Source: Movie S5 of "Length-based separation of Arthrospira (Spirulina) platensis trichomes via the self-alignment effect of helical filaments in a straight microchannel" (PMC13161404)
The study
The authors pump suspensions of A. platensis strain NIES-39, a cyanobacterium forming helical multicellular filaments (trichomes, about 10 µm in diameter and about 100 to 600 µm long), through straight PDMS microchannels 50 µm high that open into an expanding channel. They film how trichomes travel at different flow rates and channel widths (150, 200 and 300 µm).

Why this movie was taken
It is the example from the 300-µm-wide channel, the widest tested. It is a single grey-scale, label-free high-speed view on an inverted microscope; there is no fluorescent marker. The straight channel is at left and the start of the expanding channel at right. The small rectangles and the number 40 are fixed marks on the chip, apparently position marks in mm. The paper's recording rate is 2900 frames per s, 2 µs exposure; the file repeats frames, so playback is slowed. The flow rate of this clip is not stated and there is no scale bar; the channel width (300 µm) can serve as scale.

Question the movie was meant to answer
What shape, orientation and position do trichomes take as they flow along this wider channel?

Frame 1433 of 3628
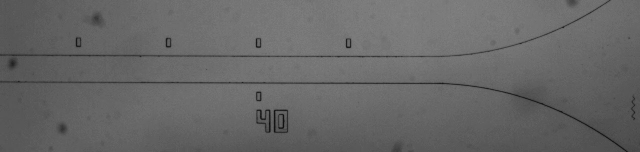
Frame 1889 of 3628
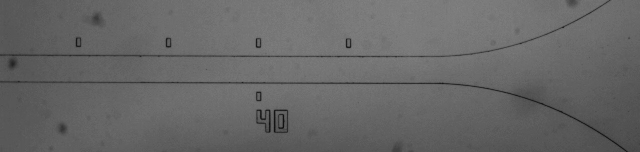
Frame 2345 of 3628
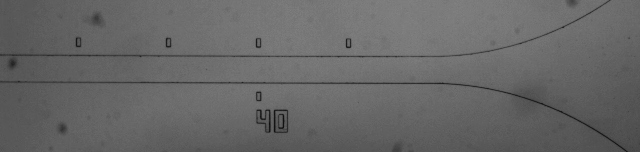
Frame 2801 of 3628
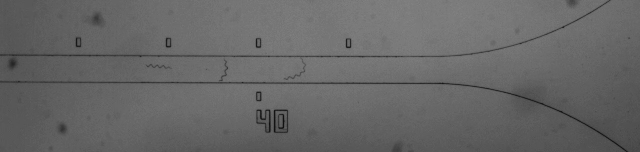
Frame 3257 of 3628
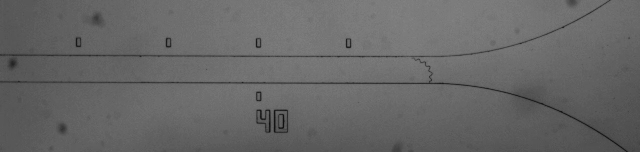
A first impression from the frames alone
Only one end of a wall-to-wall trichome lags, although both ends reach near-wall fluid. Seen: in frames 1657, 2382, 2796, 3210 and 3257 a spanning trichome trails one end obliquely along one wall, while its other end reaches close to the opposite wall and stays nearly crosswise, not swept back. The notes report such lopsided bows held for over 4 mm. The trailing end is on either side (one wall in 1657, 2382 and 2796, the other in 3210 and 3257), so a fixed tilt of the chip or a single helix handedness does not easily explain it. Known: flow slows at both side walls, so equal retardation should give a symmetric bow or chevron, as in frames 518 and 1139. Inference: the symmetric shape may be unstable, or the two ends may differ in depth, gap to the wall, contact, or terminal cell-row shape. A flow-selected symmetry breaking of a flexible helix is not explained by the notes.

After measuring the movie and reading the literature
Most steady wall-spanning filaments travel as lopsided hooks
In one movie of a 300-µm channel, all five long spiral cyanobacterial filaments that touched or nearly touched both walls and held a steady shape travelled as lopsided hooks, trailing one end along one wall; why they are lopsided was not established.

The cause of the lopsided shape could not be tested here. The shape itself is real. Of 29 trichomes tracked through the 300-µm channel, eight had both sides within 30 µm of a wall. Five of these, 372-441 µm long, held a hook: one end swept 60-74° along a wall, the other 7-10°. Their asymmetry hardly changed over 4.3-4.5 mm, with shape variation below 5 µm. A sixth, 298 µm long, was only mildly lopsided; two were unsteady. The trailing wall was bottom in two hooks and top in three. Both ends enter slow near-wall fluid, so the reader's first refutation fails; the second, off-centre position, cannot be separated from the shape.

Several cited frames need correction. Frames 3210 and 3257 show one trichome. Frame 2796 shows a changing shape, and frame 518 a passing bow. The steady chevron of frame 1139 stops about 36 µm short of one wall, so no steady symmetric trichome with the same wall contact exists in this movie. Bending is made by flow: the chevron and all four hooks followed straighten in the expansion.

The source paper names stable one-wall (E) and two-wall (D) patterns and suggests a semicircle arc as the threshold. For 300 µm that is 471 µm, and all five hooks are shorter. They therefore fit the range between E and D. Fig. S2 and S3 show E reaching such lengths and few D, but not how hooks were classed. The authors leave E's mechanism open.

I first read the hooks as lengthened E. Further measurement weakened this. The trailing limb overlaps E but also overlaps the chevron, and a 367-µm one-wall trichome differs clearly from 372- and 377-µm hooks. Four hooks followed leave 64-130 µm from the axis, near the chevron (54 µm), whereas twelve steady or near-steady one-wall trichomes leave at 275-433 µm. These exit values largely magnify position in the straight channel. A 439-µm chevron and a 441-µm hook show that length alone does not decide.

Other tests were negative or inconclusive: speed did not track wall-layer contour, end contrast gave no clear depth signal, and the simple model failed. Steady bows in narrower channels were nearer symmetric, but flow rates were not matched.

What is left as new is modest: a steady lopsided two-wall shape, five trichomes, one movie. Filming the entrance and the whole 300-µm channel with depth information would test how it arises.

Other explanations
1. Flow-selected symmetry breaking of a bow (about 20%). For: 5 of 5 long steady two-wall trichomes are lopsided, either way round. Against: no steady hook is seen forming from a bow; t3 becomes diagonal; t12 stays symmetric, though it does not meet the two-wall criterion. Needed and not available: entrance view, longer field, validated simulation.
2. Depth or wall-contact differences between ends (about 20%). End contrast (top/bottom): t18 22.4/23.3, t19 24.4/22.5, t22 21.5/22.1, t26 25.1/19.9, t35 21.6/24.2. Trailing end higher in 4 of 5 (t18, t19, t22, t26), lower in t35; differences are mostly small. Contrast is a weak depth proxy, so this is not excluded.
3. Off-centre position as cause (about 10%). Mean offset is 15-34 µm toward the trailing wall in 5 of 5, but partly follows from the hook itself. The reader's second refutation is therefore untested.
4. Intrinsic bend: unlikely, because hooks straighten in the expansion (4 of 4 followed; t19 lost).
5. Tracking, blur or repeated frames: unlikely.
Chip tilt or one fixed handedness bias: not favoured, since hooks trail on both walls (2 and 3), but five is few.

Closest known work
PMC13161404 (source, opened) is nearest: same movie; stable one-wall and two-wall shapes and a length threshold. Left as new: a steady, strongly lopsided two-wall shape in 5 trichomes of the 300-µm channel, with its measurements.
PMC6021115 (opened in passages): red cells show a symmetric 'croissant' and asymmetric 'slipper' in Poiseuille flow; similar idea of symmetric and asymmetric travelling shapes, different object.
PMC5687761 (opened in passages): bent and U-shaped nanofilaments in oscillatory flow in a 200-µm channel, analysed near the centreline; no wall spanning.
PMC5945045 and PMC13385021 (search openings only): trichome stiffness; curved fibres in turbulence.
Searches 26-29, 32, 33, 38 found no closer case; they cover openly licensed papers only. The simulation and actin studies the source cites as resembling Pattern D (refs 37, 38) were not opened.

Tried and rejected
Elastic-fibre model with local drag: mostly gave wall-parallel fibres at L/w 1.0-1.4 and did not reproduce Pattern E, so it cannot test the cause. Trailing-limb comparison: hooks overlap both one-wall trichomes and the chevron, so not diagnostic; my first claim that hooks are simply lengthened Pattern E is withdrawn. Speed versus contour in slow layers r = 0.10, versus length r = -0.21: no support for a simple wall-drag account. Depth by end contrast: inconclusive. Most automated S1 indices rejected because of overlaps and tumbling. Exit tracking lost t19, t20, t29, t30, t32.

